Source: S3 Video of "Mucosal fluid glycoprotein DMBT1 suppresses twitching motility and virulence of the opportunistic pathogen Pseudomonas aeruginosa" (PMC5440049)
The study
The authors place Pseudomonas aeruginosa on a gellan gum medium under a glass coverslip, with human tear fluid, other fluids or buffer (PBS) absorbed into the medium, and film the colony edge to measure twitching motility, a surface-associated movement that depends on type IV pili.

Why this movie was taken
It is one of a set of three comparing strain PAO1 in PBS, PAO1 with tear fluid, and a mutant. This one is the mutant, PAO1-pilA::Tn, with a transposon inserted in pilA, the gene for the major subunit of the type IV pilus. The caption does not state which fluid was on the medium. Single panel, label-free differential interference contrast (DIC), 60x oil-immersion lens, 37°C, with no fluorescent marker; grey levels show optical relief only. Filming began after about 4 h of incubation; one frame every 10 s for 5 min (31 frames). The caption gives a 20 µm scale bar, but no bar or clock is visible in the first and last frames.

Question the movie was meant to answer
How do the bacteria and the colony edge behave over 5 min in this mutant?

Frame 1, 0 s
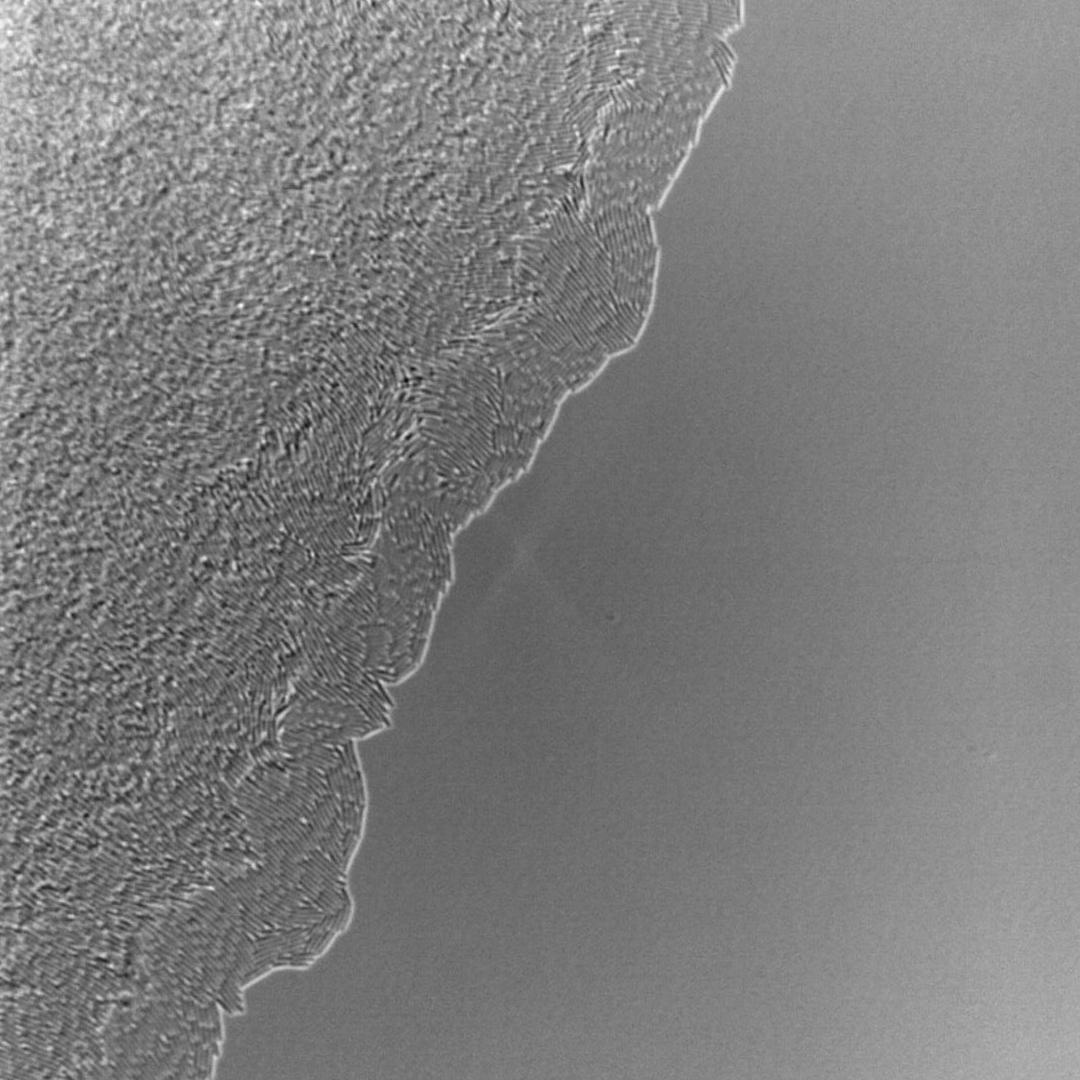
This is the edge of a *P. aeruginosa* colony growing in the thin space between gellan gum and glass, where rod-shaped cells normally spread by twitching. In the wild type, type IV pili assemble from PilA subunits, extend, stick to the surface or to neighbouring cells, and retract, dragging the cell forward. In other work, twitching wild-type cells typically leave the edge as aligned rafts and form branching trails. The pilA insertion removes the major subunit, so these cells should be unable to make working pili. The flagellum is not the target of this mutation, but swimming is probably of little use in such tight packing. The movie therefore asks what is left when pulling is lost: growth, division and passive pushing.

After about 4 h, the colony has a compact, unbroken front of shallow lobes and notches, with no rafts or single cells on the bare medium ahead. Near the edge, the rods lie side by side in what looks like a single layer, in patches of shared orientation that meet at abrupt boundaries, and many outermost cells lie along the margin. Such patches commonly arise when dividing rods push on one another. Deeper in, the rods are harder to resolve, probably because cells are stacked. One frame cannot show whether any cell is moving.

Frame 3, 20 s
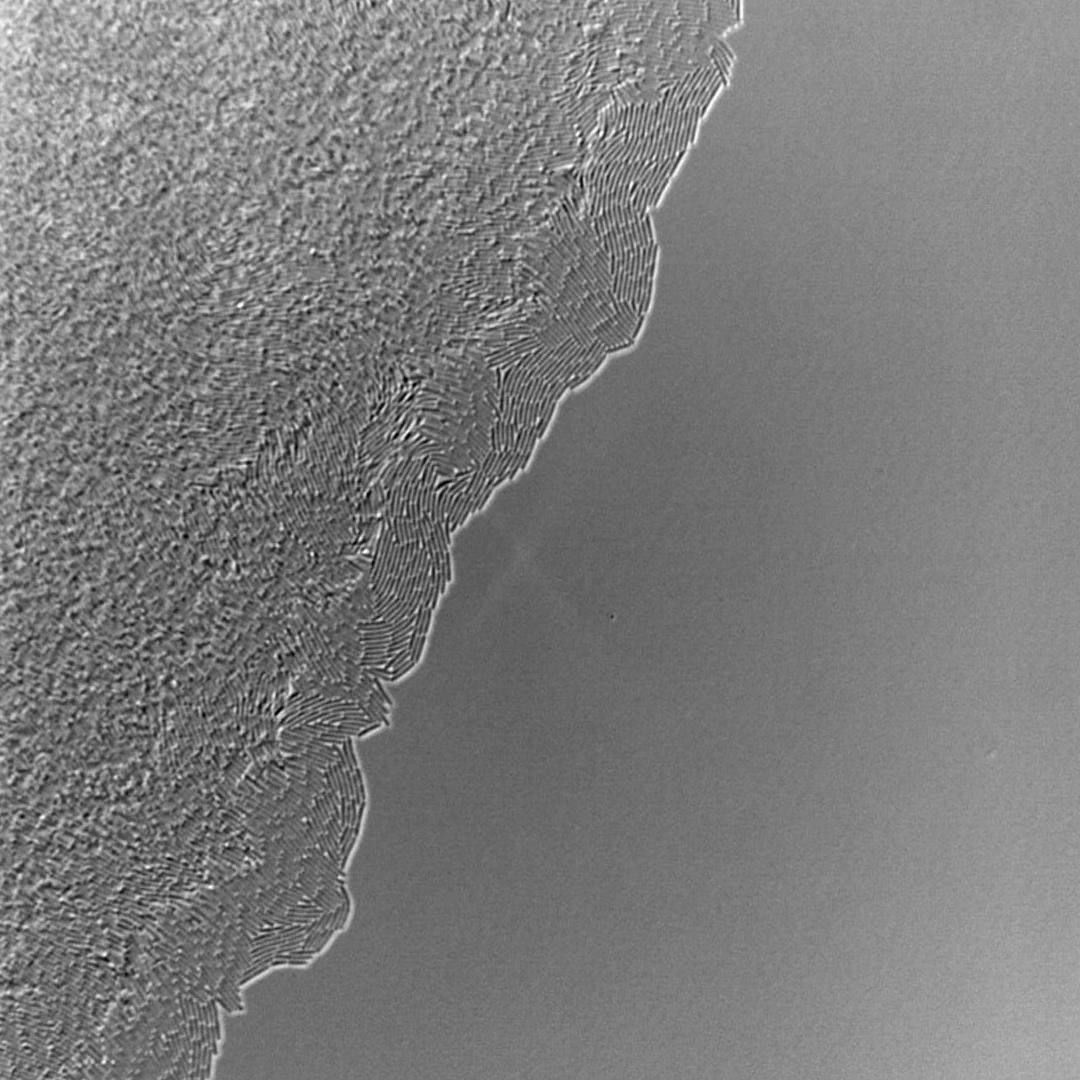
The mutant colony holds its position: over 20 s every lobe and notch of the front stays in place, and no cell or raft moves onto the bare medium. In the companion film of PAO1 on PBS, rafts at the edge advance about 2–4 µm per minute, or roughly 1 µm in 20 s, and cells around them part and rejoin. The stillness therefore fits the loss of pilus retraction, although 20 s is a short test. Growth should continue, but a rod that doubles in tens of minutes lengthens by only about 1% in 20 s, too little to see here.

The rods seem to appear at the rim only because the focus changed after the first frame; they did not realign. The sharper view refines the first note: in many lobes, rods lie roughly parallel to the margin in bands several cells deep, not just in the outermost row. Outward pushing by dividing cells behind them, against the resistance at the edge, probably built this order over the preceding hours. Growing E. coli monolayers under glass, which do not twitch, also align with their free edge (PMC6180060).

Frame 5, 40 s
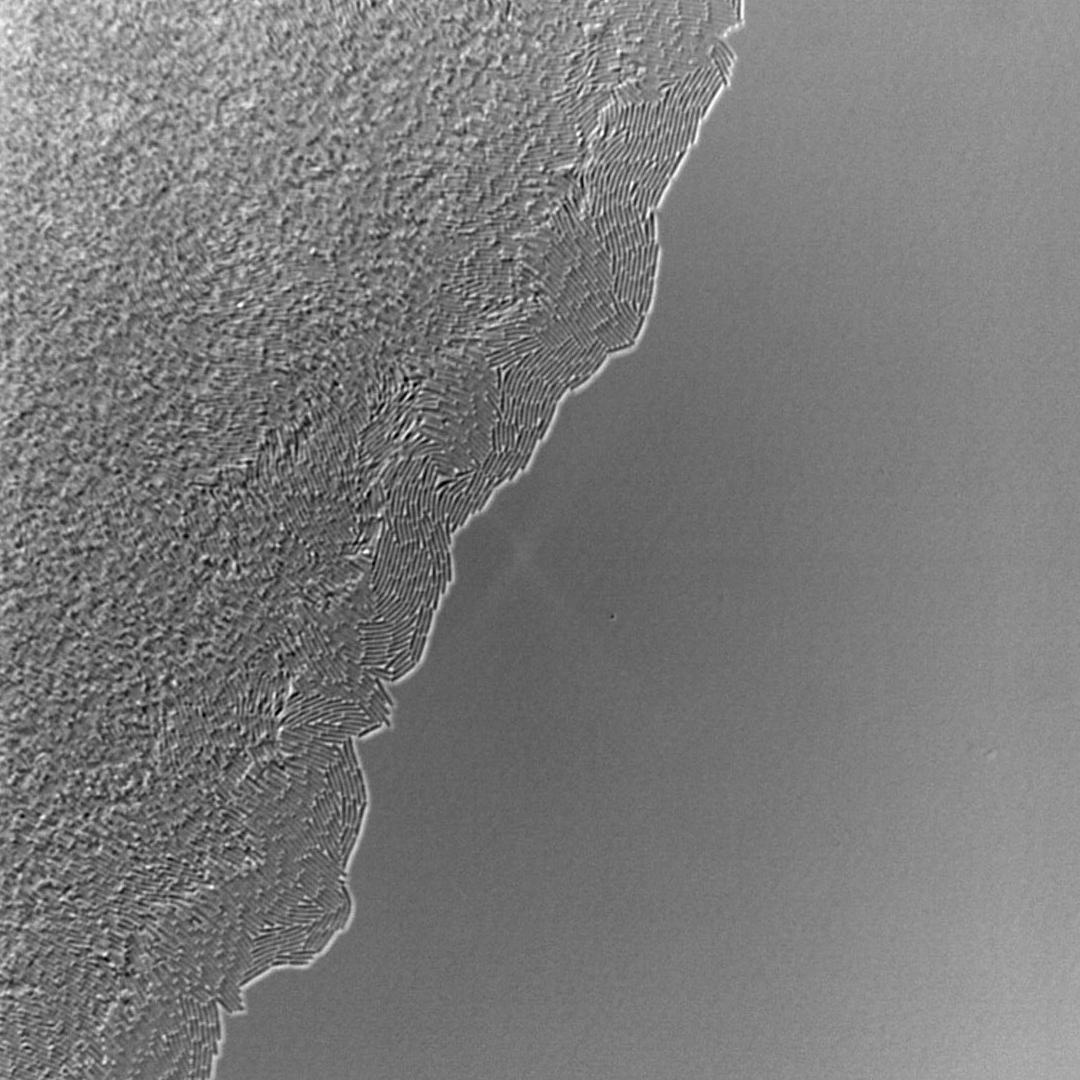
At one shallow notch the packing gives way: between 30 and 40 s the two or three outermost rods swing by roughly 10°, from leaning inward to lying along the margin, and move outward by almost half a micrometre. They pull away from the rods behind them, leaving a small gap, and the end of a neighbouring rod now sits between the two rows. The notch becomes shallower. A jump this large within 10 s is too fast for rod elongation during that time. It probably released stress that growth had stored in a jammed corner, with the free space of the notch letting the rods turn. A pilus pull would look similar for one step, but these rods neither leave the front nor keep moving independently.

Elsewhere the mutant colony shows no twitching: rods keep their neighbours, patches keep their boundaries, and no cell or raft leaves the front. Flagella, if present, produce no visible swimming or swirling among the resolvable cells. The front as a whole also creeps outward by about a tenth of a micrometre, a small fraction of a cell width. This probably reflects growth pressure, because the elongation of many packed cells behind adds up at the rim and moves whole patches together.

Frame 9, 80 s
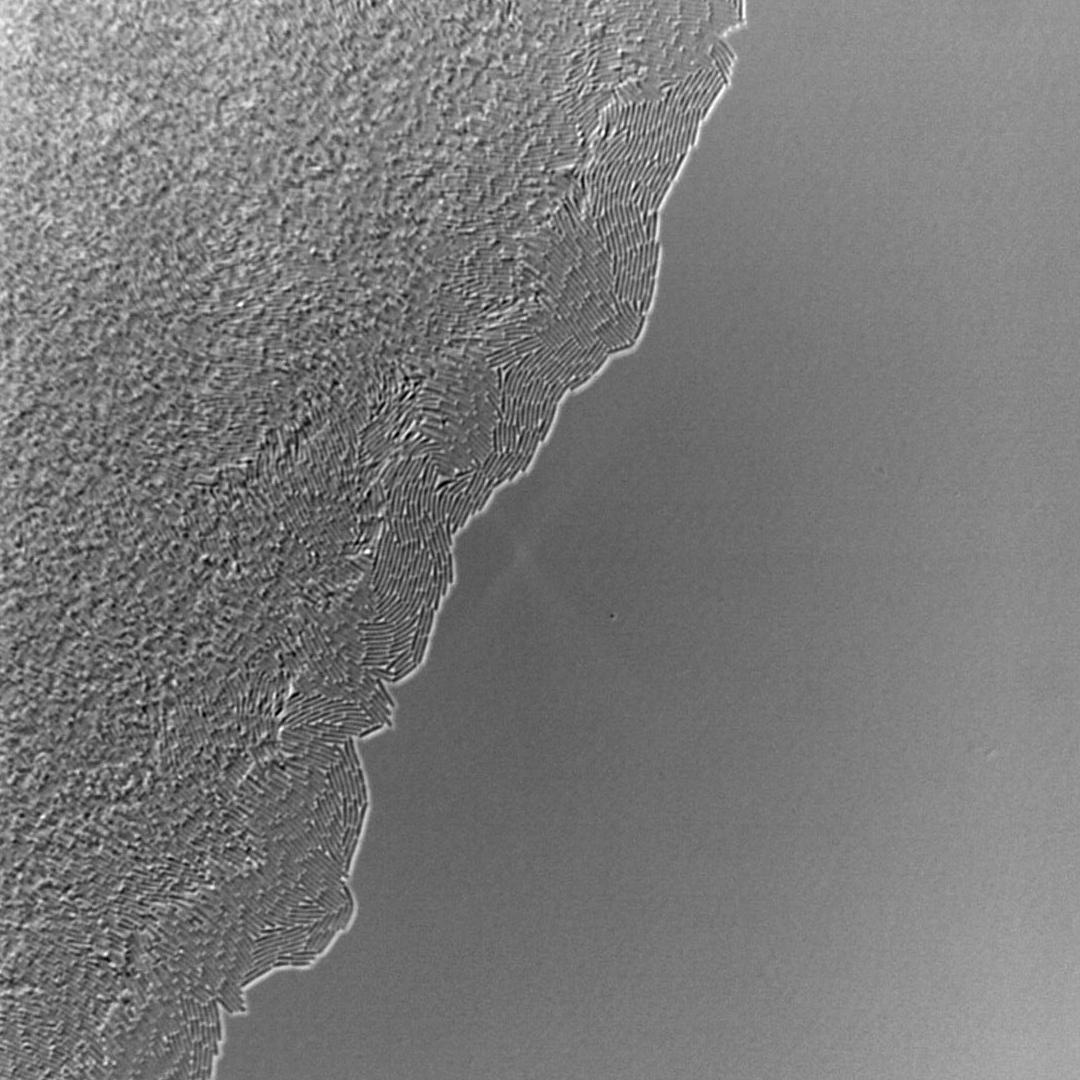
The rearrangement at the shallow notch spreads along the rim: between 40 and 50 s the outermost rods beside it slide lengthwise toward the notch by about 0.3 µm, while rods a few rows behind barely follow. Rows that had moved together thus slip past each other, and the notch is now almost filled. Growth pressure probably drives this too, with the swing of the first rods removing what held the row in place. The slip stops within tens of seconds, and no cell breaks out onto the bare medium.

The rest of the front creeps outward as a sheet, by about 0.2 µm in 40 s, or a third of a cell width. The speck ahead drifts less, and mainly parallel to the front, so stage drift does not explain the advance. The outward movement fades gradually with depth and is almost gone about 30 µm behind the margin, as expected if rods through this whole zone elongate and their small contributions add up. If the rods double in tens of minutes, each adds only about 1% in 40 s, so a zone of this depth is about what such an advance needs. Fluid uptake or matrix swelling could give a similar pattern, and growth farther in may be absorbed by stacking.

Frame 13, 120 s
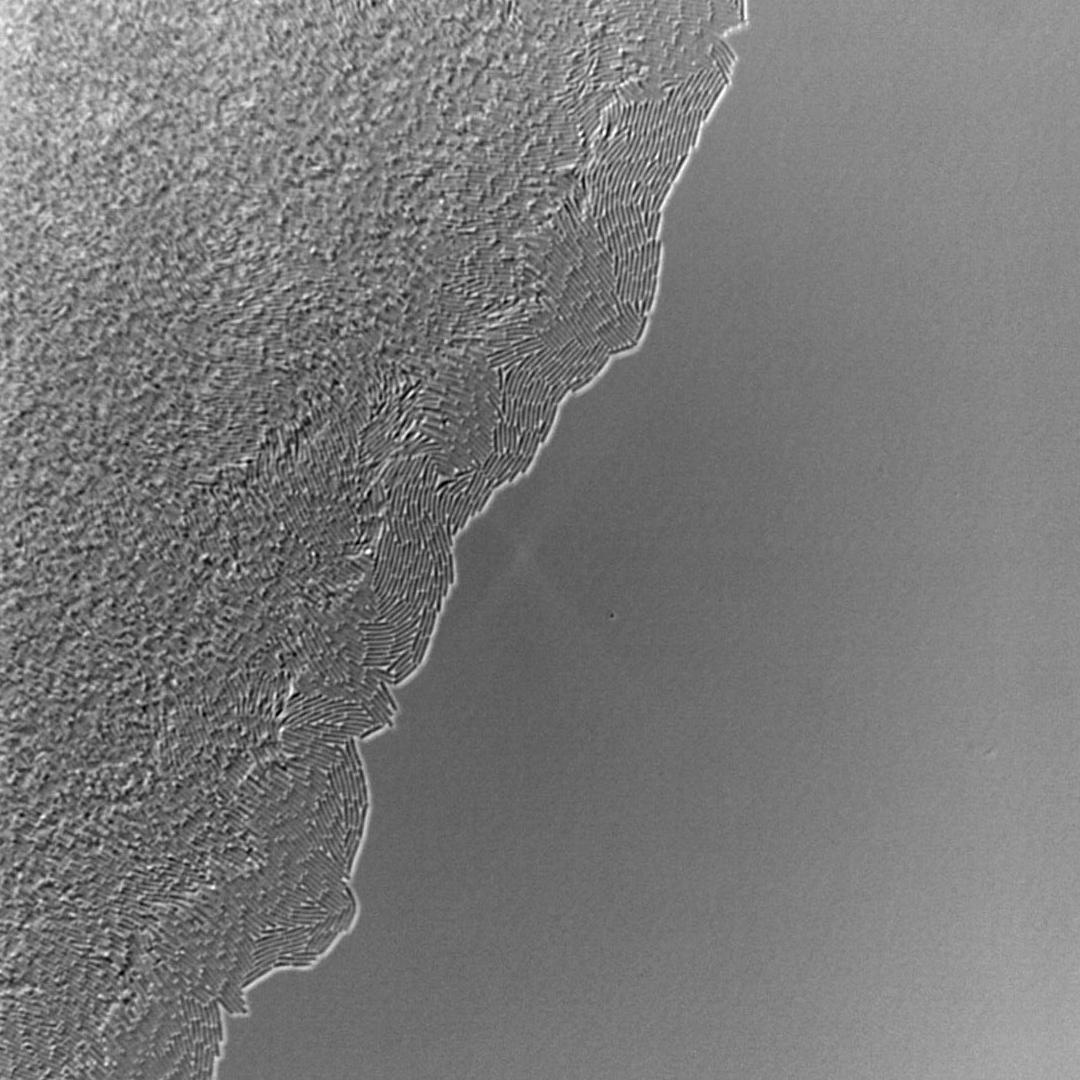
The mutant colony keeps expanding as a slow, coherent sheet. Over these 40 s the lobes and the small projecting group of rods move outward by about a quarter of a micrometre, a third of a cell width. Averaged along the front the advance is steady, but it is not smooth everywhere. At the notch where rods had slipped, the remaining gap between them closes between 100 and 110 s. In the same 10 s, a patch several micrometres behind the front abruptly changes its relief pattern, perhaps because cells there shifted between layers. Twitching is also jerky, because individual pili attach, retract and let go, so jerkiness alone cannot exclude it. What separates these steps from twitching is that they are rare, stop quickly and carry no cell away.

Most of the rim still behaves almost like a solid. The curved bands and the abrupt boundaries between patches persist, and most cells keep their neighbours. Without pili to pull on each other, the cells probably rearrange only where growth has built up enough stress or a gap gives room. Surfactant-aided sliding could ease this spreading, but in P. aeruginosa it was described in cells lacking both pili and flagella (PMC8533327), and these frames cannot separate it from growth pressure.

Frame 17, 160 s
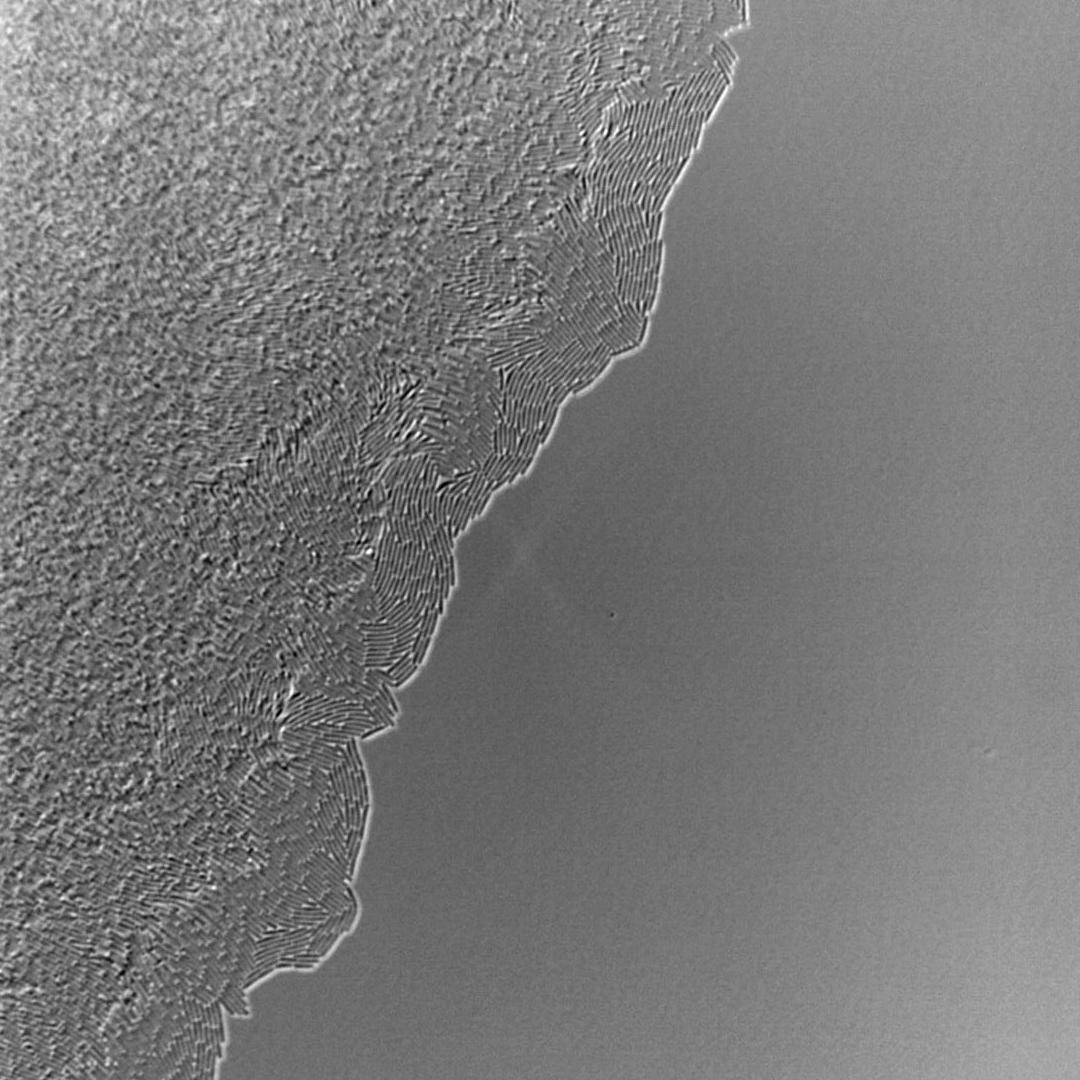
The mutant colony is still spreading mainly by slow, collective creep, about a quarter of a micrometre in these 40 s, and no rod leaves the front. One more local slip occurs in the lobe next to the projecting group: between 130 and 140 s, rods lying side by side shift along one another and most of a small gap at their ends closes. Growth pressure can do this by pushing rods into the nearest free space, so it needs no residual twitching.

Junctions where patches meet, several cells behind the rim, move outward much less than the margin does. The junction from which the projecting group fans out covers about a third of the distance its tip does. The rim is therefore stretching outward, as expected when rods throughout it elongate and their small contributions add up toward the free edge. A sheet simply sliding forward, or pushed only from the deep colony, should carry those junctions along almost as far as the margin. This favours growth within the rim over sliding as the main source of the movement, although surfactant may still lower the resistance and swelling of matrix in the rim could give the same pattern.

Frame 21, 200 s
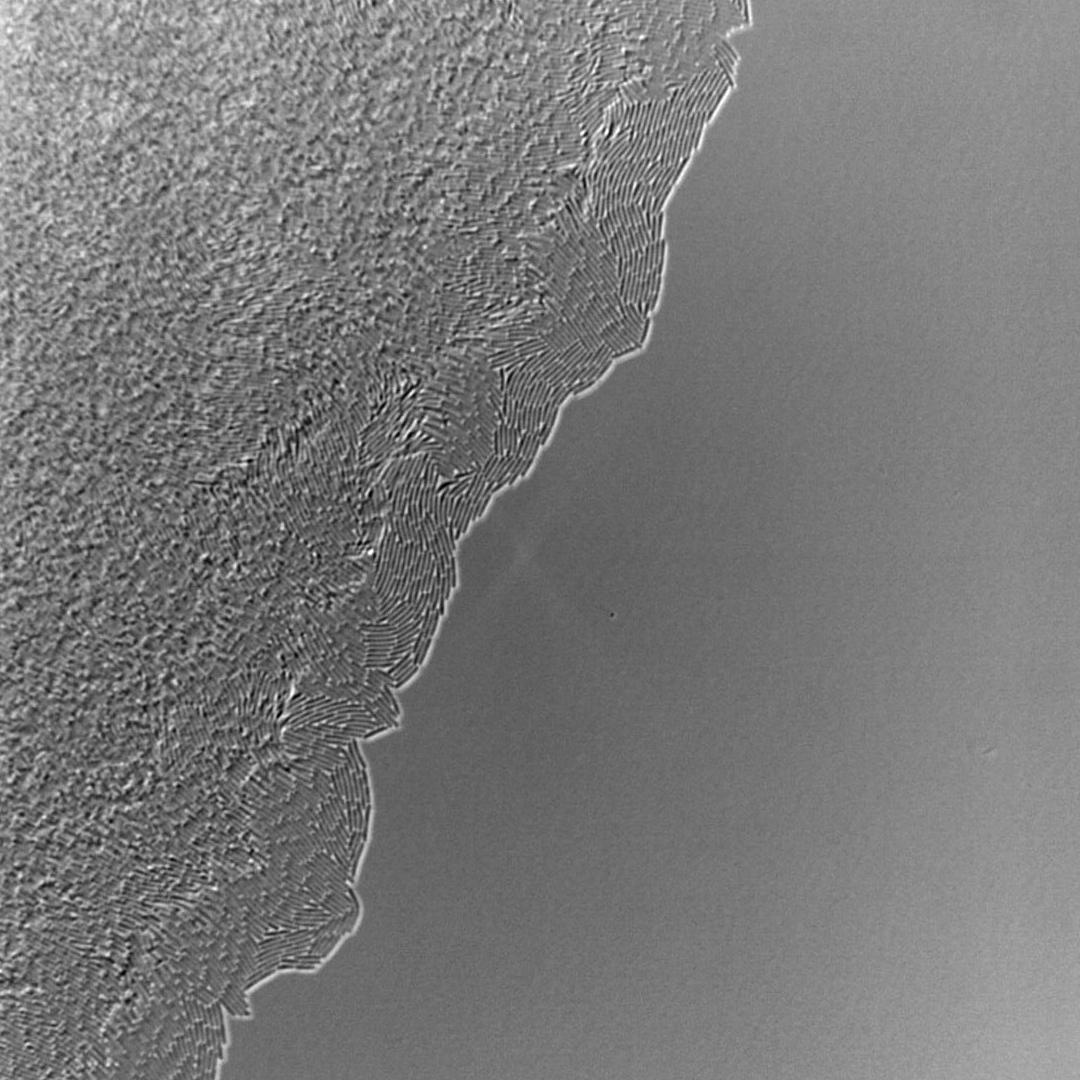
The mutant colony keeps creeping outward as a sheet, by about a quarter of a micrometre in 40 s. No abrupt slip stands out in this interval, the rods hold their neighbours and no cell leaves the front, so 200 s have passed without visible twitching.

The rods' orientation may help shape this advance. Behind the tip of the projecting group, rods fan outward from a junction deeper in the rim, so their lengthening should push the tip forward directly; a few rods lying obliquely cap the tip and are carried along. In the lobes, the outer rods lie along the margin. Their lengthening presses along the edge, yet the band hardly stretches in that direction, because neighbouring lobes grow and press back. The expansion therefore goes almost entirely outward, the one free direction. Lobe crests do not advance consistently more than the notches between them, so the front moves forward without its outline sharpening into fingers. The movement of the packing shows the sheet expanding, but single rods were not followed through elongation and division, so growth remains an inference.

